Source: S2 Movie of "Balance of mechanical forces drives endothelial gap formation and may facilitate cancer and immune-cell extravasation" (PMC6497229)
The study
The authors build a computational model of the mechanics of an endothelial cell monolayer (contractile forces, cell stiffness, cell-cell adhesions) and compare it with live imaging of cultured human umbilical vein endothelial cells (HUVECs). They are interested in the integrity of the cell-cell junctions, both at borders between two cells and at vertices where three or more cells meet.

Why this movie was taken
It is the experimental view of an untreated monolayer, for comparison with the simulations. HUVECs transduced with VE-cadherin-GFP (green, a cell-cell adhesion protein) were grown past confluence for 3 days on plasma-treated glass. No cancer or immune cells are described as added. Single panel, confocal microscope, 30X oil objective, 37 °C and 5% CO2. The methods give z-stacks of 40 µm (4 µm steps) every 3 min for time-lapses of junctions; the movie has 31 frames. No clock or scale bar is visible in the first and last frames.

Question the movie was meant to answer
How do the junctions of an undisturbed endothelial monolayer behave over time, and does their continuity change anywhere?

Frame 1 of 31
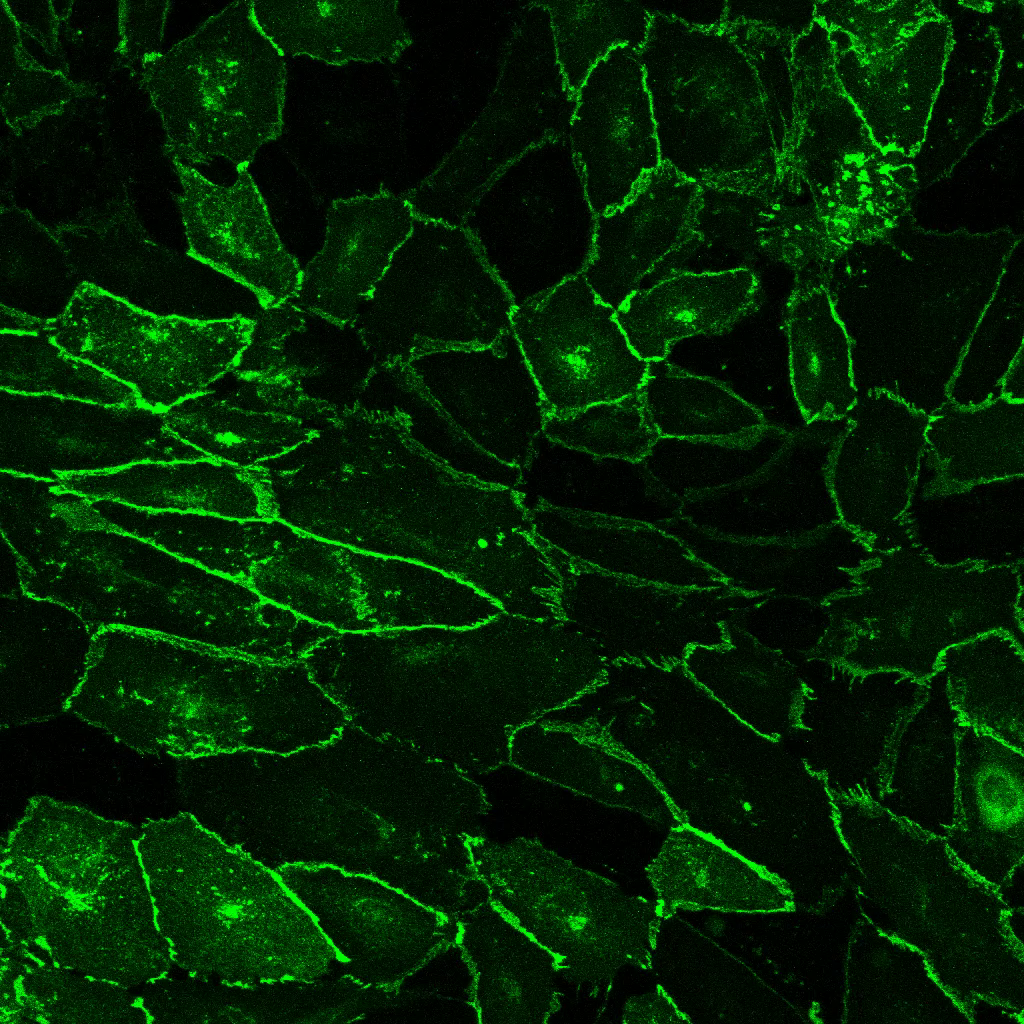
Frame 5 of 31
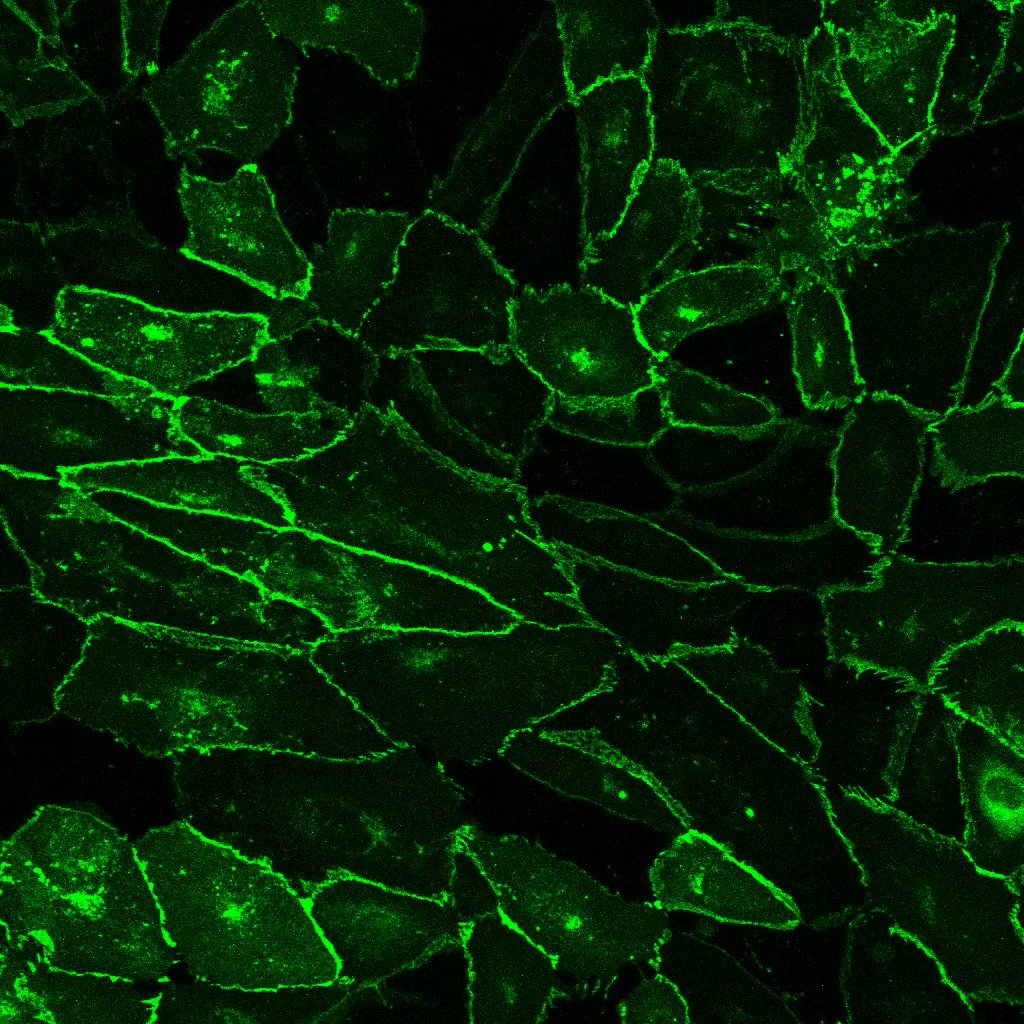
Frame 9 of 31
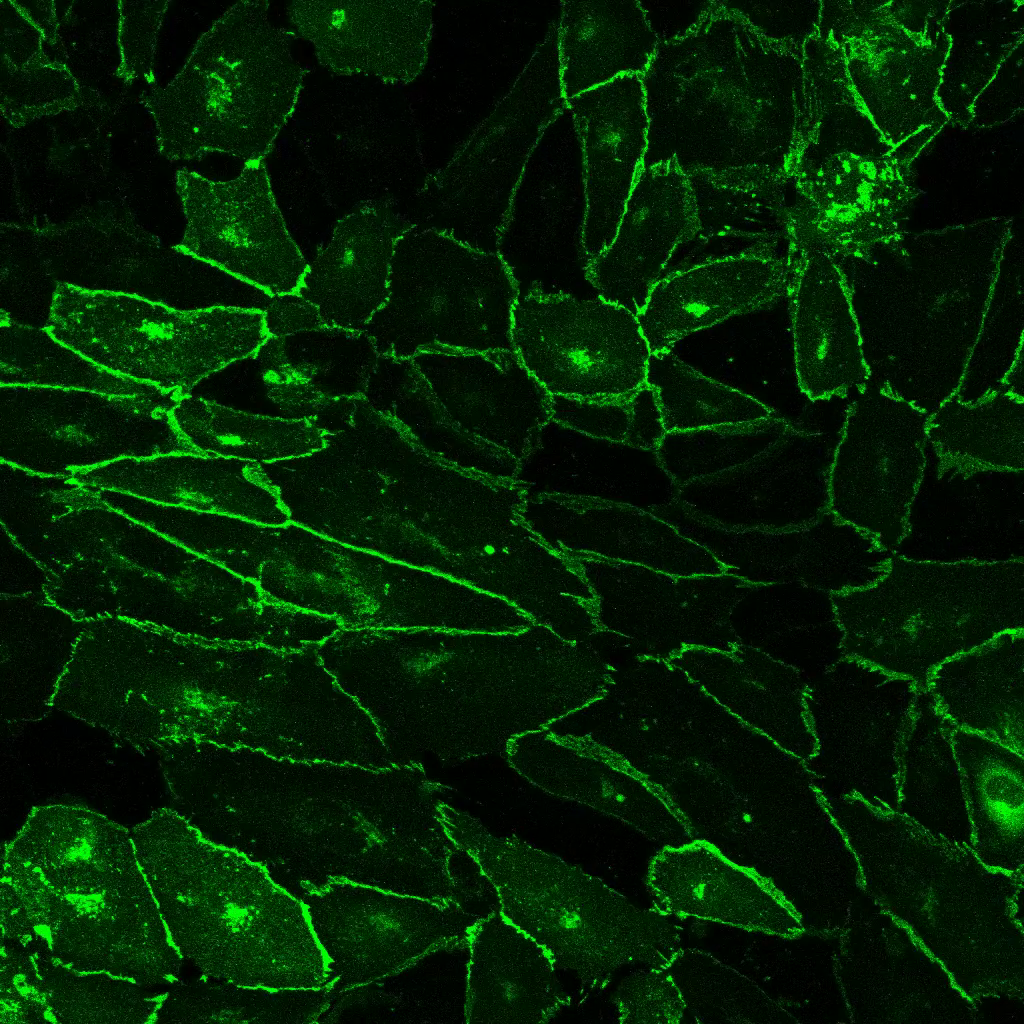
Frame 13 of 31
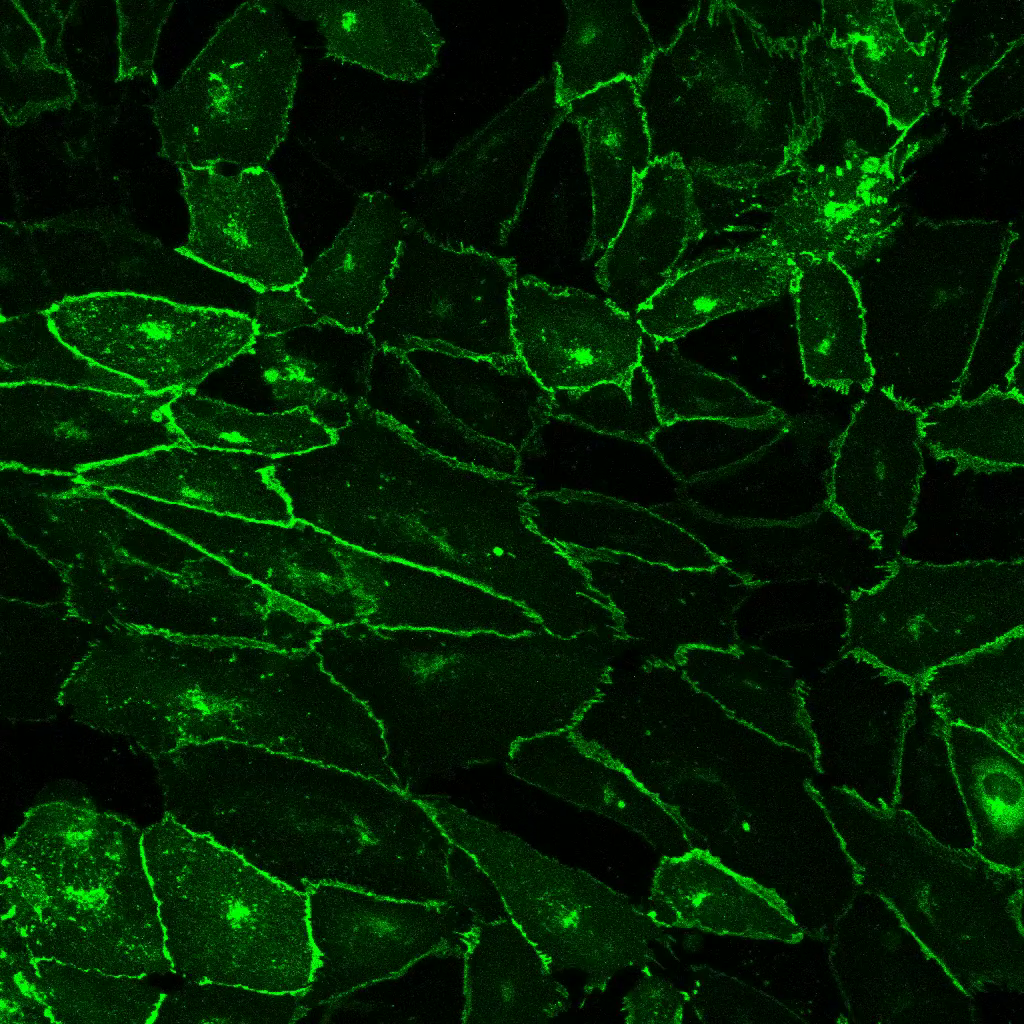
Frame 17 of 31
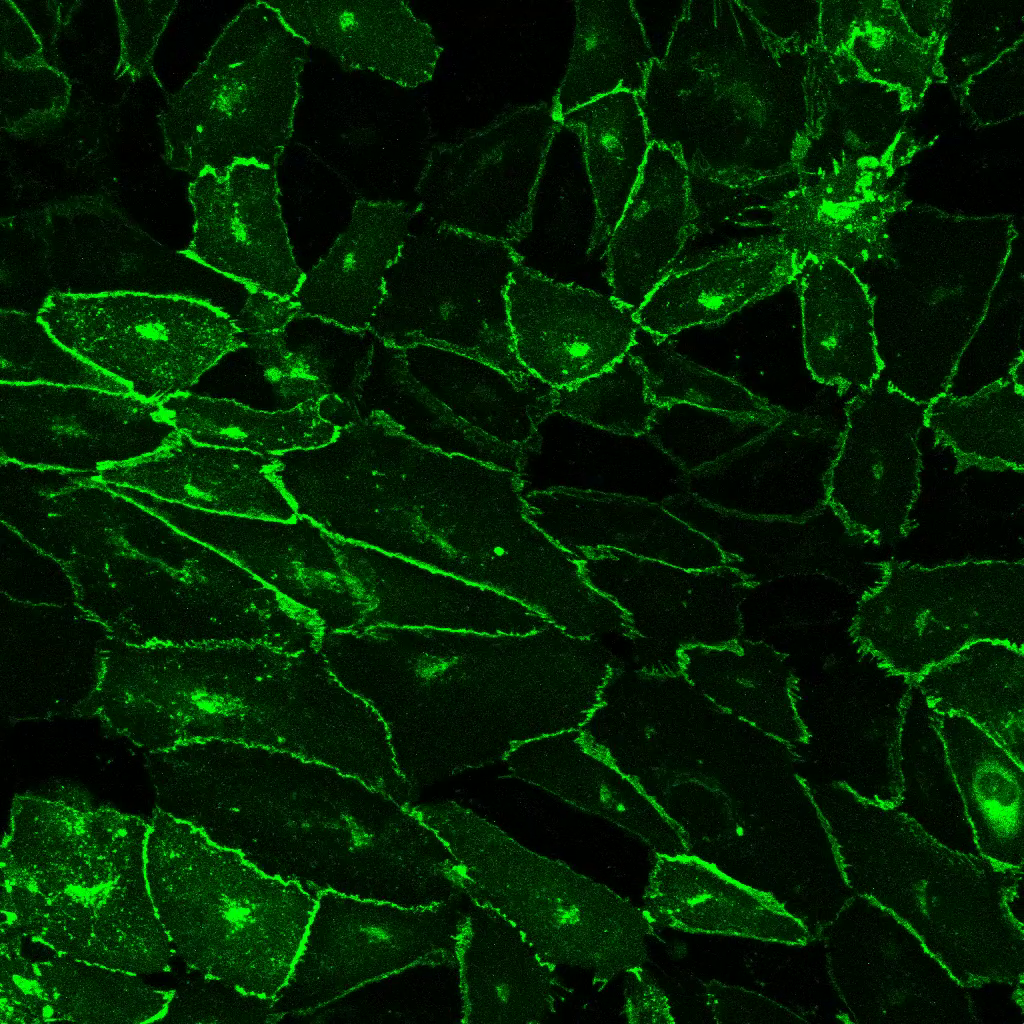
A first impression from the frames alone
Two VE-cadherin clusters and a beaded line between them become one crescent, then one rosette. Early frames show an upper and a lower bright cluster (clear around frames 7 to 10), with a beaded line running obliquely between them. The line breaks into dots by about frames 14 to 17. The upper cluster fades, the lower one becomes a crescent (frames 20 to 25), then a compact rosette (frames 29 to 31). This may be one cell whose Golgi or endosomal compartments merge. It may instead be two overlapping cells whose mutual border dissolves, or one cell covering another. Border loss without separation would be a form of lost continuity that gap-scoring cannot see. Sequence seen; identity inferred.

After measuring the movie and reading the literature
Two bright clusters part rather than merge
In one cell outline of a human vessel-lining cell sheet, two bright VE-cadherin clusters drift apart instead of merging, and the upper one lies beside a faint bulge that passes the outline's edge, which may mean that two cells overlap there, though this could not be proved.

The tests that would settle this, nuclei and depth, cannot be run on the one-channel movie, and the co-drift control came out against a strong claim. What follows concerns one cell outline in one movie.

The first reader saw two bright VE-cadherin clusters and a beaded line that seemed to become one crescent and then a rosette. The parts are real: two clusters are distinct from about frame 6, the line on the left flank fades, and the lower cluster turns into a crescent and a ring. The line's bright fraction on a fixed path falls from 0.54-0.80 to 0.04-0.32, while the right border stays at 0.62-1.00.

The two named clusters do not become one. Their distance grows from 32-34 to 74-78 px. The lower cluster doubles in area by frame 25, while the upper is still separate, and gains more than twice what the upper loses. The upper cluster's fate after frame 28 is unknown. A smaller third spot may join the rosette, by eye only. The lower cluster's brightening is not special: perinuclear signal also rises in 5 of 5 other cells measured.

A dim, rim-free bulge lies beyond the cell's upper border, over a dark area that is probably GFP-poor endothelium, as in S7 Fig. The upper cluster reaches into it near frames 14-15, and both move left further than the cell's left edge, its right border or the neighbour's cluster. However, bulge position correlates with the upper cluster (0.93) hardly better than with the neighbour's cluster (0.88), falls to 0.52 after detrending, and steps correlate at 0.16. A border ridge under the bulge exceeds the inside-cell null in 12 of 18 frames, ties in 2 and fails in 4. A second, smaller bulge appears beside the third spot, and 0 of 9 other dark areas show a clear one.

Two overlapping cells sliding past each other, one of the first reader's alternatives, remains the best reading (about 0.55). One cell with broad protrusions and vesicle pools is a serious rival (about 0.3). Merging and fusion are unlikely.

The paper does not describe this in text or in the figures opened, and its model forbids overlap. In the same cell type and reporter, perinuclear vesicles and lamellipodia overlapping neighbours beyond the junction belt are published. What may be new is only that a perinuclear cluster travels with such a protrusion: one case, unproved, of modest interest.

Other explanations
1. One cell with broad protrusions followed by vesicle pools, about 0.3. For: two bulges each beside a spot, interrupted border, non-specific drift, published lamellipodia beyond the VE-cadherin belt. Against: a second cluster as bright as a perinuclear one; bulge present for at least 15 frames (about 45 min if 3 min per frame).
2. The two named compartments merge, about 0.05. Against: distance doubles and gain exceeds loss. For: the upper cluster's end is not tracked, and the third spot may join (by eye).
3. Border dissolves or cells fuse, about 0.03. The line fades, but it lies on the left flank, not as a full border between the clusters, and the upper cluster leaves.
4. Focus or projection alone, about 0.07. The right border stays bright, and it cannot give the steady lateral travel; it may explain the upper cluster's final fading and part of the late brightening.

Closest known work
Nearest, PMC4320108 (opened at passages): confluent HUVEC with VE-cadherin-GFP, intense perinuclear vesicles, lamellipodia passing beyond the VE-cadherin belt and transiently overlapping neighbours. Left as new: only the possibility that a perinuclear cluster travels with such a protrusion, 1 case, unproved.
PMC7815704 (opened at passages): JAIL, 1-5 µm overlapping protrusions that make VE-cadherin plaques. Same kind of overlap, smaller and adhesion-building.
PMC6510885 (opened at passages): VE-cadherin in endocytic and recycling vesicles in HUVEC. Same compartment, no such time course.
PMC5738342, PMC6119192 (abstracts only): junctional lamellipodia in endothelial rearrangement.

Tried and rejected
Merging of the named pair: rejected by distance, area and intensity. Bulge-cluster correlation as proof of one moving cell: withdrawn, since control objects drift alike. 'Border stays intact under the bulge': narrowed to weakened, above null in 12 of 18 frames. 'Lower cluster brightens specially': withdrawn, 5 of 5 other cells and the neighbour rise too. Bulge area in frames 1-8 and 31: not used, contaminated by the slanting border. Similar bulges at 9 other dark areas: 0 clear; this search was by eye. Searches for whole endothelial cells passing under neighbours found nothing closer, within open-access titles and abstracts only.

